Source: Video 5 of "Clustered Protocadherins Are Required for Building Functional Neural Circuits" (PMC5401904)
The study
Clustered protocadherins (Pcdh) are cell-surface recognition proteins; mice have 58 isoforms from three gene clusters (alpha, beta, gamma). The authors study neurons and circuits from mice lacking all three clusters (Δαβγ, carrying a TAF7 rescue transgene).

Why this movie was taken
It is the Δαβγ half of a pair with a control movie (Movie 4). Hippocampal neurons dissociated from E16.5 embryos were cultured for 20–21 days, in which they gather into clusters, and loaded with the calcium dye Oregon Green BAPTA-1 AM (green, brighter when calcium rises). Live confocal imaging, single panel, one cluster; the round green bodies are the dye-loaded cells. The methods give one image every 100 ms for 2 min and a field of 105.9 × 105.9 µm; no clock, scale bar or label is seen in the frames supplied, and playback speed is not stated. The genotype is inferred from the file number and the text. No drug is mentioned for this movie.

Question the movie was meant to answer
Does calcium change in the neurons of a Δαβγ cluster, in which cells, and how are the changes in different cells related in time?

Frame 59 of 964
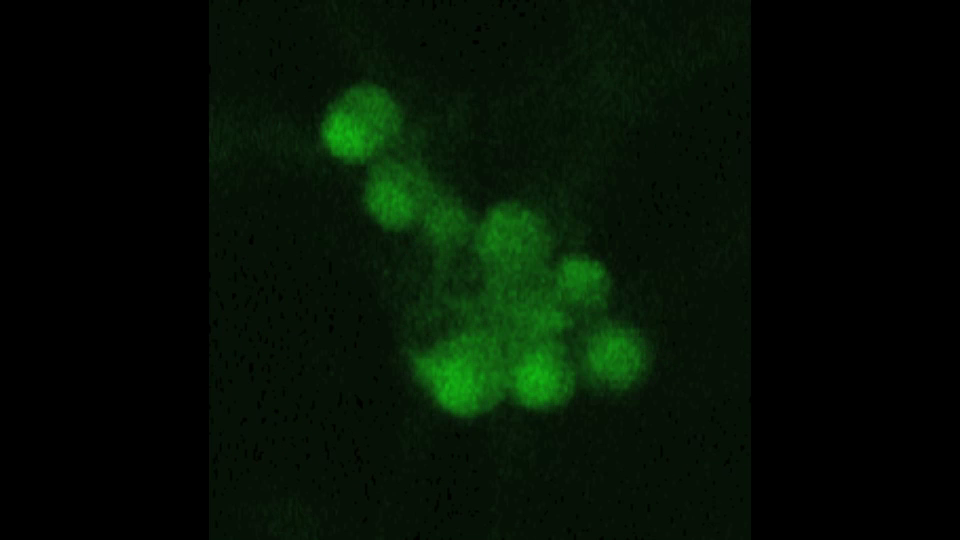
These hippocampal neurons, dissociated from an embryo and cultured for about three weeks, have gathered into a small clump of about nine distinguishable cell bodies, with a short chain of somata leading away from the main group. In cultures of this age, neurons are usually joined by axons, dendrites and synapses. When a neuron fires, voltage-gated channels admit calcium to the soma, with NMDA receptors and internal stores able to add to it; pumps and exchangers then clear it more slowly. Oregon Green BAPTA-1 therefore reports a burst of spikes as a fast rise and slower decay. Excitatory synapses can recruit many cells almost together, whereas weak or sparse coupling would leave them firing separately. The title card just shown labels the neurons Δαβγ, so they lack all clustered protocadherins, which elsewhere guide neurite self-recognition, connectivity and survival [PMC7688460]; the movie asks whether the cluster is still active and how its cells are timed. The card also gives double speed, and the recording starts only after it.

At this moment every soma holds dye, but unequally: two neurons at the base of the clump and the one at the end of the chain are brightest, while the cells between are dimmer. A single frame cannot separate higher calcium from greater dye loading or focal depth, particularly as this dye fluoresces at resting calcium. I take this as a provisional baseline, probably near rest.

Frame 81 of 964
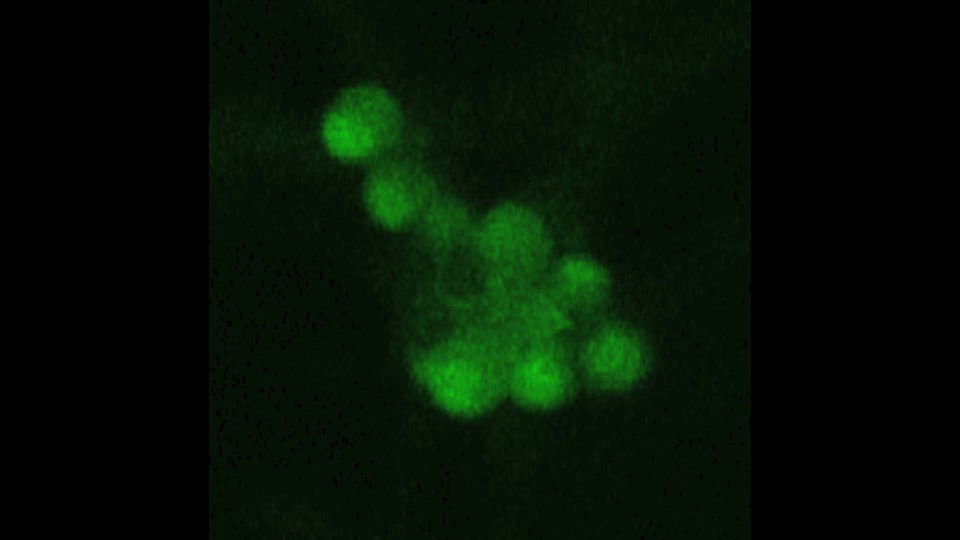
The neurons stay quiet over this interval, with no soma showing a calcium rise that stands out from frame-to-frame noise. The cells that were brightest, two at the base of the clump and one at the end of the chain, remain so, and the dimmer ones between them hold their level. If the movie's frames span the 2-minute recording, this is roughly two to three seconds, long enough for a burst-driven transient to have visibly risen or begun to decay.

The steadiness supports reading the earlier frame as a baseline. It also makes it more likely that the unequal brightness comes from dye loading, cell thickness or focal depth than from some neurons being caught mid-transient, although a steadily higher resting calcium in those cells remains possible. Isolated spikes could still be hidden in the noise. In other hippocampal cultures, network bursts are separated by silent gaps of seconds or longer, so this pause does not show that the cluster is inactive or uncoupled.

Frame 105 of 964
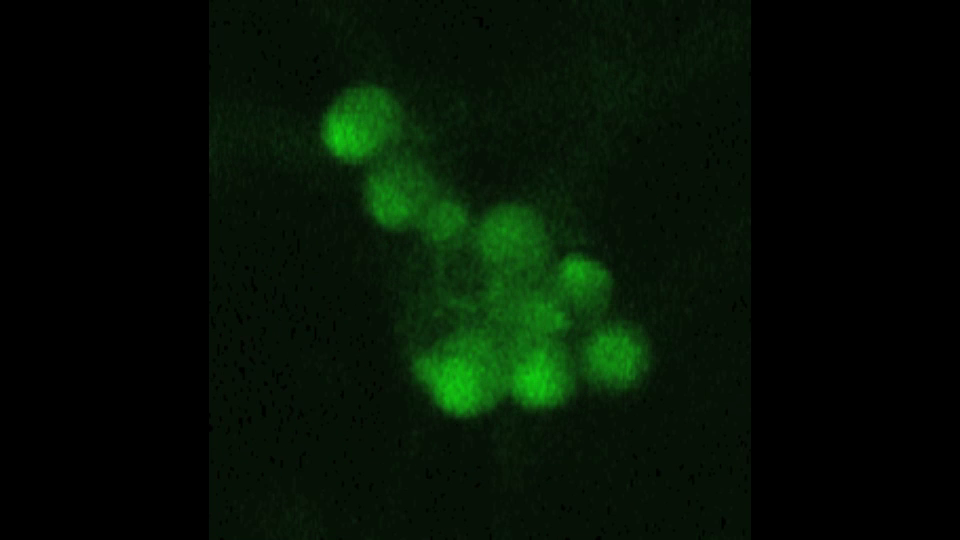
The neurons have just fired a shared burst, the first clear sign that this cluster is active and coupled. Between frames 81 and 83, somata throughout the main clump and the chain brighten together, and by frame 105 they have decayed most of the way back, with the two basal neurons still slightly raised. If the frames span the 2 minutes, the rise took no more than about a quarter of a second and the decay a few seconds, fitting rapid calcium entry during spiking followed by slower pumping and exchange.

The two basal neurons, the middle of the clump and the cells on the adjoining flank respond strongly, by about 60 to 120 percent over rest, and the small chain neuron nearest them by about half; the second chain neuron responds weakly and the end cell modestly. Unequal amplitudes followed by a smooth decay argue against flicker in illumination, though stray light could inflate the dimmer cells' responses. Recurrent excitatory synapses probably recruited the cells, but common input from outside the field or gap junctions could also do so. No leader cell is resolvable. Even without clustered protocadherins, these neurons can fire together.

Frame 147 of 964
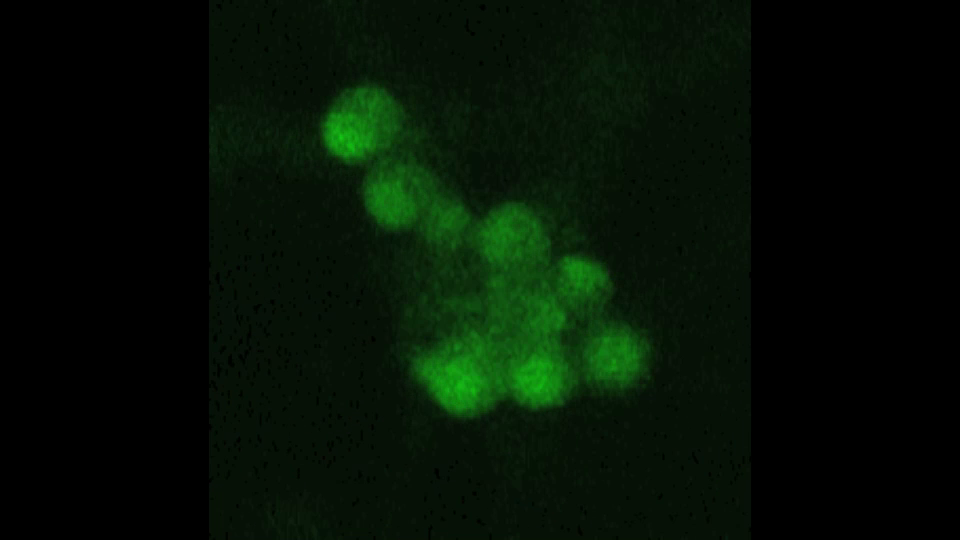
The neurons are finishing recovery from the shared burst and have not fired another one together. The two basal neurons and their flank neighbours dim slightly and gradually, mostly in the first half of the interval, then level off, while the chain's end cell hardly changes. If the frames span the 2 minutes, this covers about five seconds. A second burst like the first would probably have left a visible decay, though small or single-spike signals could be missed.

The slow tail fits membrane pumps, sodium–calcium exchange and reuptake into stores removing the last excess calcium. Mitochondrial release may prolong it, as may the dye itself, a high-affinity calcium buffer. Slight bleaching could add to the dimming.

The silence may reflect depleted synaptic vesicles or calcium-activated potassium currents, both known to follow bursts in other cultures, or simply a lack of triggering input. The basal cells remain brightest after recovery, again favouring unequal dye loading or focal depth.

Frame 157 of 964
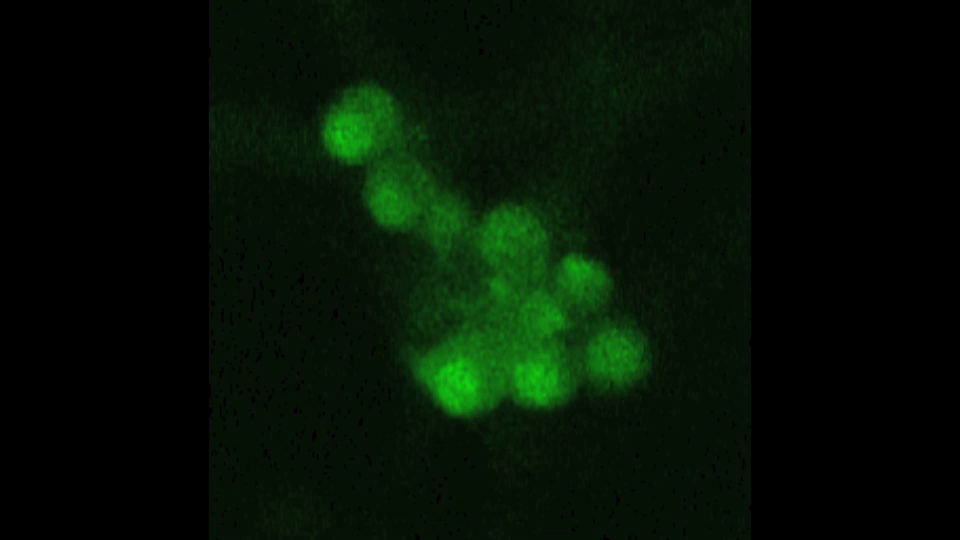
The neurons fire a second shared burst about nine seconds after the first, if the frames span the 2 minutes, so the cluster is bursting repeatedly and whatever silenced it was short-lived. Calcium jumps between frames 147 and 149, within about a quarter of a second, most strongly in the basal neurons and the middle of the clump. The chain responds weakly and the outermost flank neuron barely changes, so participation is uneven. Faint strands around the clump also brighten, probably neurites carrying the burst.

Most of the signal falls by frame 153, then more slowly. In the basal neurons the periphery dims first, leaving a round core brighter than before the burst; in the left one the core peaks only after the periphery has begun to fall. This core is probably the nucleus, where calcium enters by diffusion and clears slowly, although overlapping cells with different decays could look similar. Repeated synchrony favours recurrent excitation or a shared input over coincidence, but no leader is resolvable.

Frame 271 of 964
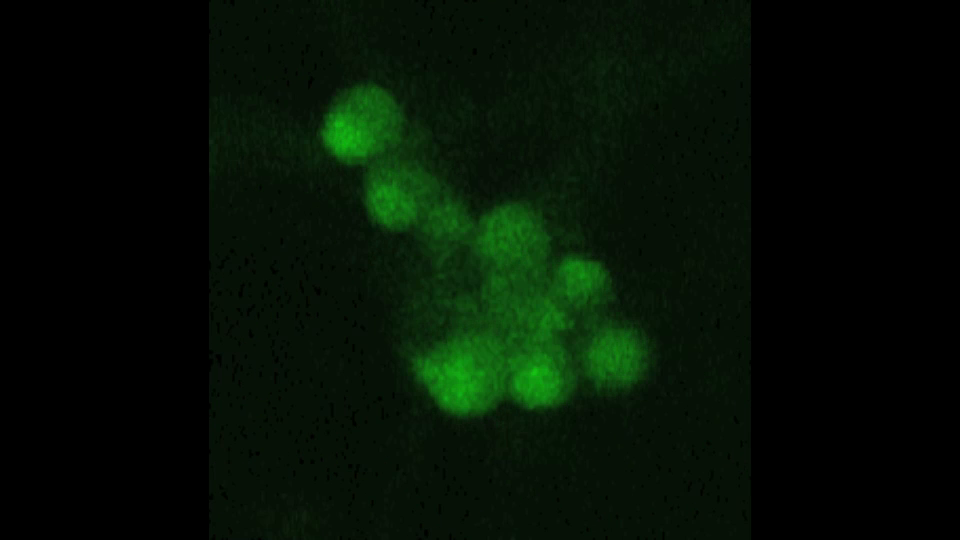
The neurons clear the calcium left by the second burst and then stay quiet, with no third shared burst detected. If the frames span the 2 minutes, about 16 seconds have passed since that burst, nearly twice the gap between the first two, so the bursting looks irregular rather than clock-like. A small or very brief event could still have been missed.

The bright cores of the two basal neurons and the small soma in the middle of the clump fade mostly within the first two to three seconds, then settle, while the chain's end cell barely changes. This fading shows that the extra core signal was a transient calcium rise, compatible with slow nuclear clearance. The right basal neuron keeps a brighter centre at rest, so part of that pattern is probably dye distribution or cell thickness.

Pumps and exchangers have probably restored resting calcium. Silence outlasting this recovery suggests that residual calcium alone does not set the burst interval; slow synaptic recovery or chance triggering input may.

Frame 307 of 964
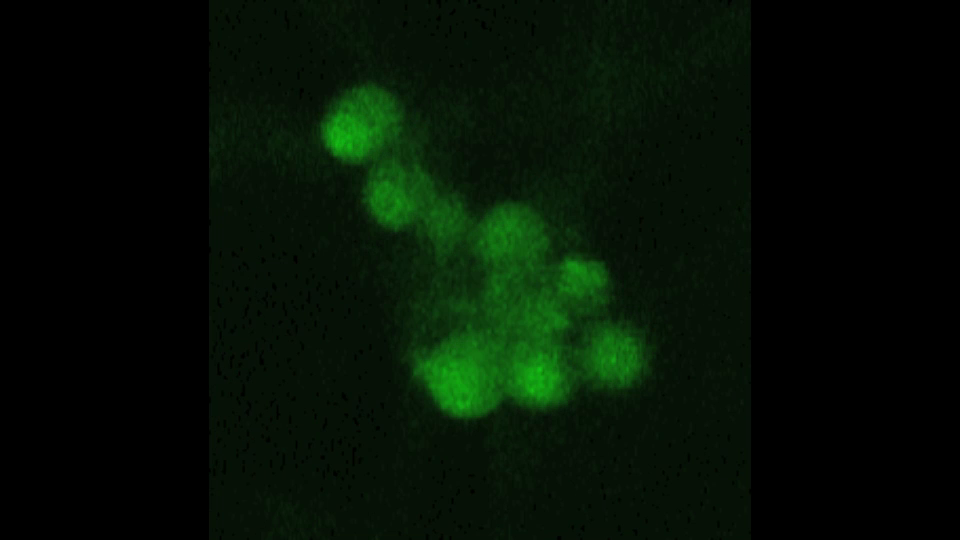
The neurons remain quiet, with no soma in the clump or chain showing a calcium rise beyond the ordinary flicker. If the frames span the 2 minutes, this adds about 4.5 seconds and brings the pause since the second burst to roughly 20 seconds. Another burst of that size would probably have left slowly fading cores in the basal neurons, and none appear, though single spikes could go undetected.

The basal neurons and the chain's end cell stay brightest, so calcium is probably near rest and their brightness mostly reflects dye or focal depth. The right basal neuron's core looks slightly less sharply bounded, a change too small to separate from noise or a slight focus shift.

The cells have stayed silent together as well as fired together, as expected if they depend on shared excitation, but silence alone cannot demonstrate coupling. What is holding off the next burst remains unresolved.

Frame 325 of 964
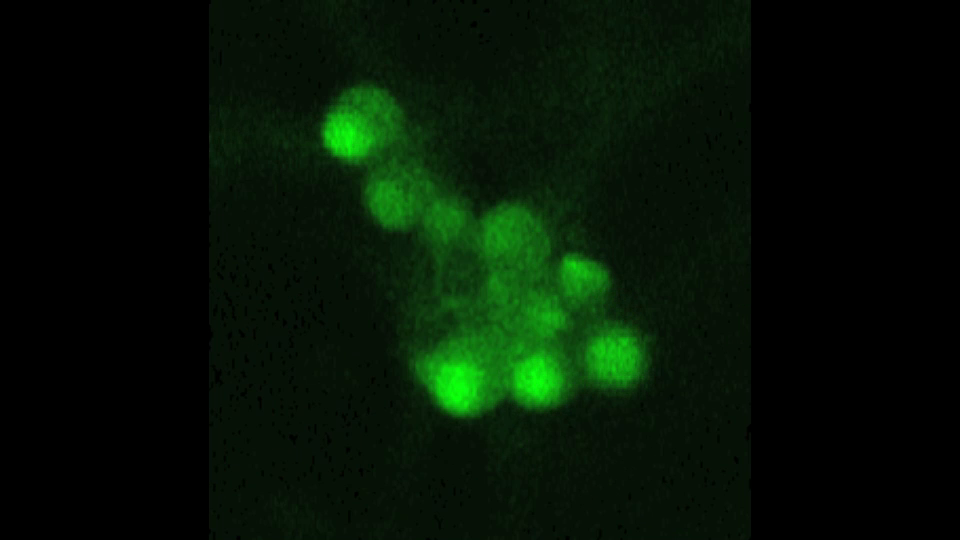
The neurons fire a third shared burst, about 21 seconds after the second if the frames span the 2 minutes, and this time they recruit every visible cell. At frame 307 only the lower edge of the left basal neuron has begun to brighten, so that cell probably leads by a fraction of a frame; by frame 309 calcium has risen across clump and chain. The burst is also longer. Signal around the cores keeps climbing to frame 311, and the chain's end cell dips there before jumping again at frame 313, so the cells probably fire repeatedly over about half a second. The end cell and outermost flank neuron, weak participants before, now respond strongly, so their earlier weakness was not fixed by poor dye loading or lack of connection. The longer rest may have let synaptic vesicles refill, but one example cannot show this.

At frame 309 the left basal neuron and the end cell brighten as hollow rings. The interiors fill over the next frames, and by frame 313 the rounded cores are brightest, then stay bright while the surround falls. This strengthens the case for calcium diffusing into nuclei, though overlapping cells remain possible. The brightest cores look saturated, so their peaks cannot be compared. At frame 325 clearance is still incomplete.

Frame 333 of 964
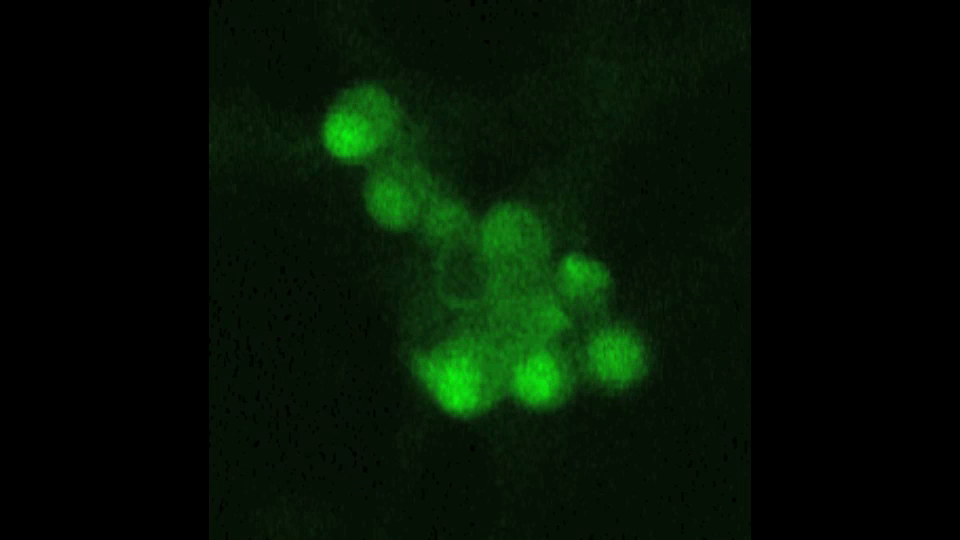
The neurons keep clearing the third burst, with no sign of renewed firing. If the frames span the 2 minutes, this interval lasts about one second. The bright cores of the basal neurons and the chain's end cell fade throughout, and the two outer flank neurons and the middle of the clump dim with them, as expected if pumps and exchangers are still removing calcium.

The signal around the basal cores, already far below its peak, falls only a little more, so the cores now hold most of the remaining excess. In this burst the surround lost half its peak within about 0.8 seconds, whereas the basal cores take about 2.4 seconds. Slower clearance is expected in a nucleus, which must lose its calcium to the cytoplasm before membrane pumps can remove it.

A thin rim stands out around a dark, round body beside the chain, either a neuron's cytoplasm around its nucleus or neurites wrapping a poorly loaded cell. Its calcium falls together with that of its neighbours, so it shows no separate activity.

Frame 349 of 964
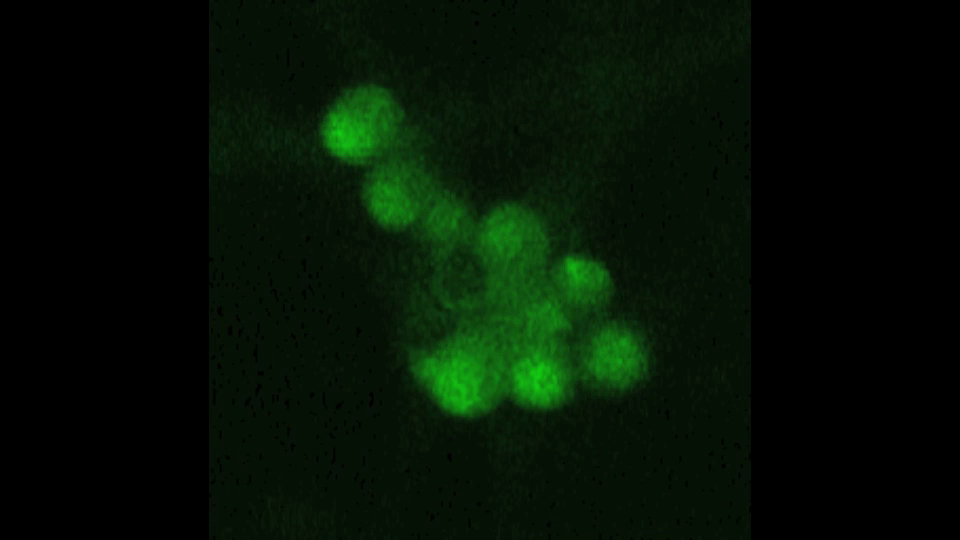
The neurons are still recovering from the third burst and do not fire again. If the frames span the 2 minutes, this is about two seconds. The bright cores of the basal neurons and of the chain's end cell fade steadily, fastest in the first second, while the signal around them falls much less, so core and surround become more alike. That convergence fits calcium leaving nuclei for cytoplasm that pumps and exchangers have already largely cleared, although overlapping cells could still contribute. The outermost flank neuron also dims, and the middle of the clump drops slightly.

No core brightens again, so the burst ends without an afterdischarge large enough to raise nuclear calcium visibly. The rim around the dark round body beside the chain fades along with the other low-signal tissue, as expected if it is cytoplasm or neurites that took part in the burst and are now clearing.

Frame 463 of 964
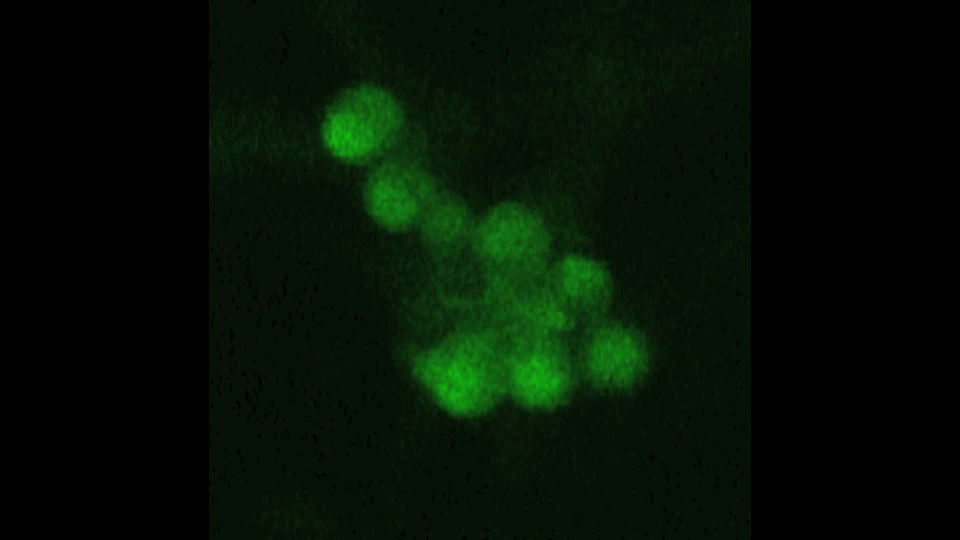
The neurons finish clearing the third burst and then rest, with no fourth shared burst detected. The basal neurons' cores fade slightly, mostly in the first few seconds, and the tissue in the middle of the clump and the small chain neuron nearest it also dim a little; after that the cells only flicker. The last excess calcium has therefore probably been pumped out or returned to stores, although slight bleaching could contribute.

If the frames span the 2 minutes, about 20 seconds have passed since the third burst, close to the 21-second pause before it and well beyond the first gap of about nine seconds. A burst as large as the third would probably have left a visible nuclear tail, but a smaller one could have been missed.

The rim around the dark round body settles to rest within the same first few seconds as the neighbouring somata, which fits falling calcium better than a focus shift. The silence is still shared, as expected if firing depends on network excitation.

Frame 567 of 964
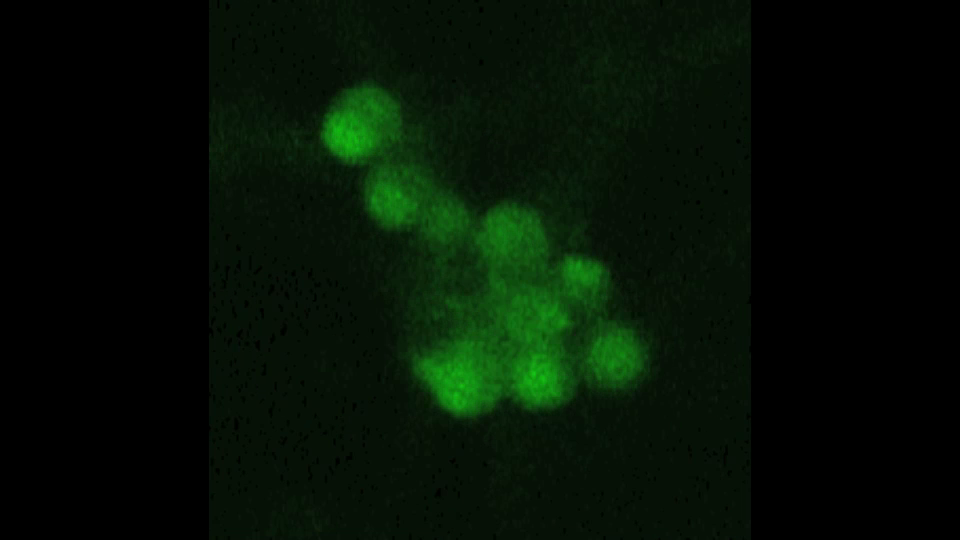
The neurons stay in their shared rest, with no fourth burst yet across the clump and chain. If the frames span the 2 minutes, this adds about 14 seconds and brings the silence since the third burst to roughly 34 seconds, the longest pause so far. The basal neurons and the chain's end cell hold their level apart from flicker, so pumps and exchangers are probably keeping calcium near rest. If recovery of synaptic vesicles alone set the interval, the pauses should be more alike; their irregularity fits bursts that also need chance triggering spikes or outside input.

The exception comes at the very end: the rounded soma in the middle of the clump is steady through frame 565, then brightens abruptly by about a tenth at frame 567, mostly around its edge, without a clear matching rise in its neighbours. A step that sudden, confined to one cell, fits calcium entering with its first spikes rather than a slow focus shift, though one frame cannot show what follows from it.

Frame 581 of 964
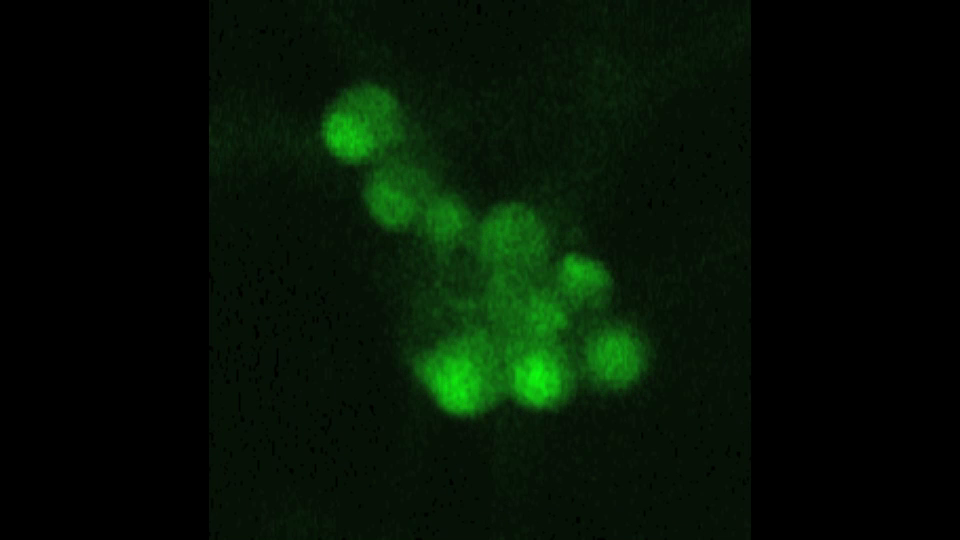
The neurons fire a fourth shared burst, ending a silence of about 34 seconds if the frames span the 2 minutes. Calcium jumps across the clump and chain between frames 567 and 569, within about a quarter of a second. The basal neurons, the middle of the clump, the outermost and small flank neurons and the small chain neuron respond strongly; the second chain neuron responds weakly and the top neuron modestly. Neurites leading away from the clump brighten too, so the burst probably extends beyond this field.

The middle soma was already rising one frame earlier, so it led the visible cells, by at most about a quarter of a second. Leading does not prove that it triggered the burst, since an unseen cell could have driven it first.

The basal neurons and end cell brighten throughout the soma, then by frame 573 the surround has dropped while off-centre cores persist, fading slowly through frame 581. This repeats the pattern expected of slow nuclear clearance. The rim around the dark round body rises and falls with the burst, as cytoplasm or neurites would. Despite the longest rest, the chain's end cell is recruited much less strongly than in the third burst, which weakens vesicle refilling as the sole control of burst size.

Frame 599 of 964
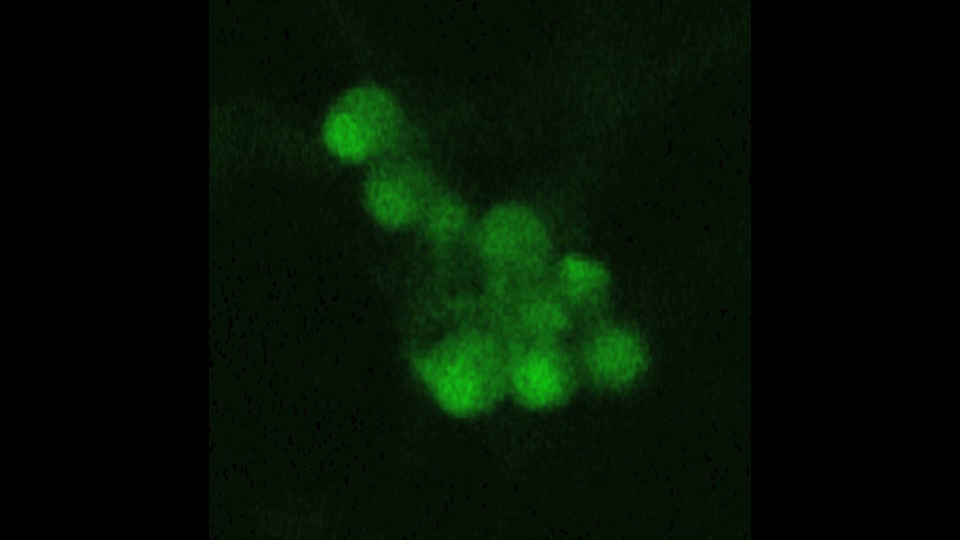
The neurons are clearing the calcium left by the fourth burst, and nothing suggests renewed firing. If the frames span the 2 minutes, this takes about two seconds. The cores of the two basal neurons fade steadily and the chain's end cell core fades more modestly, while the cytoplasm around them, already low, changes little. The outermost flank neuron, the middle soma and the small chain neuron nearest the clump also dim, whereas the large neuron at the top of the clump barely changes, having taken only a small part in the burst. Such uneven fading points to each cell removing its own calcium load rather than to bleaching.

The cores fade over seconds much as they did after the third burst, so the slow compartment behaves reproducibly, as expected if nuclear calcium must diffuse out before pumps and exchangers can remove it. Overlapping cells that clear calcium at different rates remain possible. No second rise interrupts the decay in this interval.

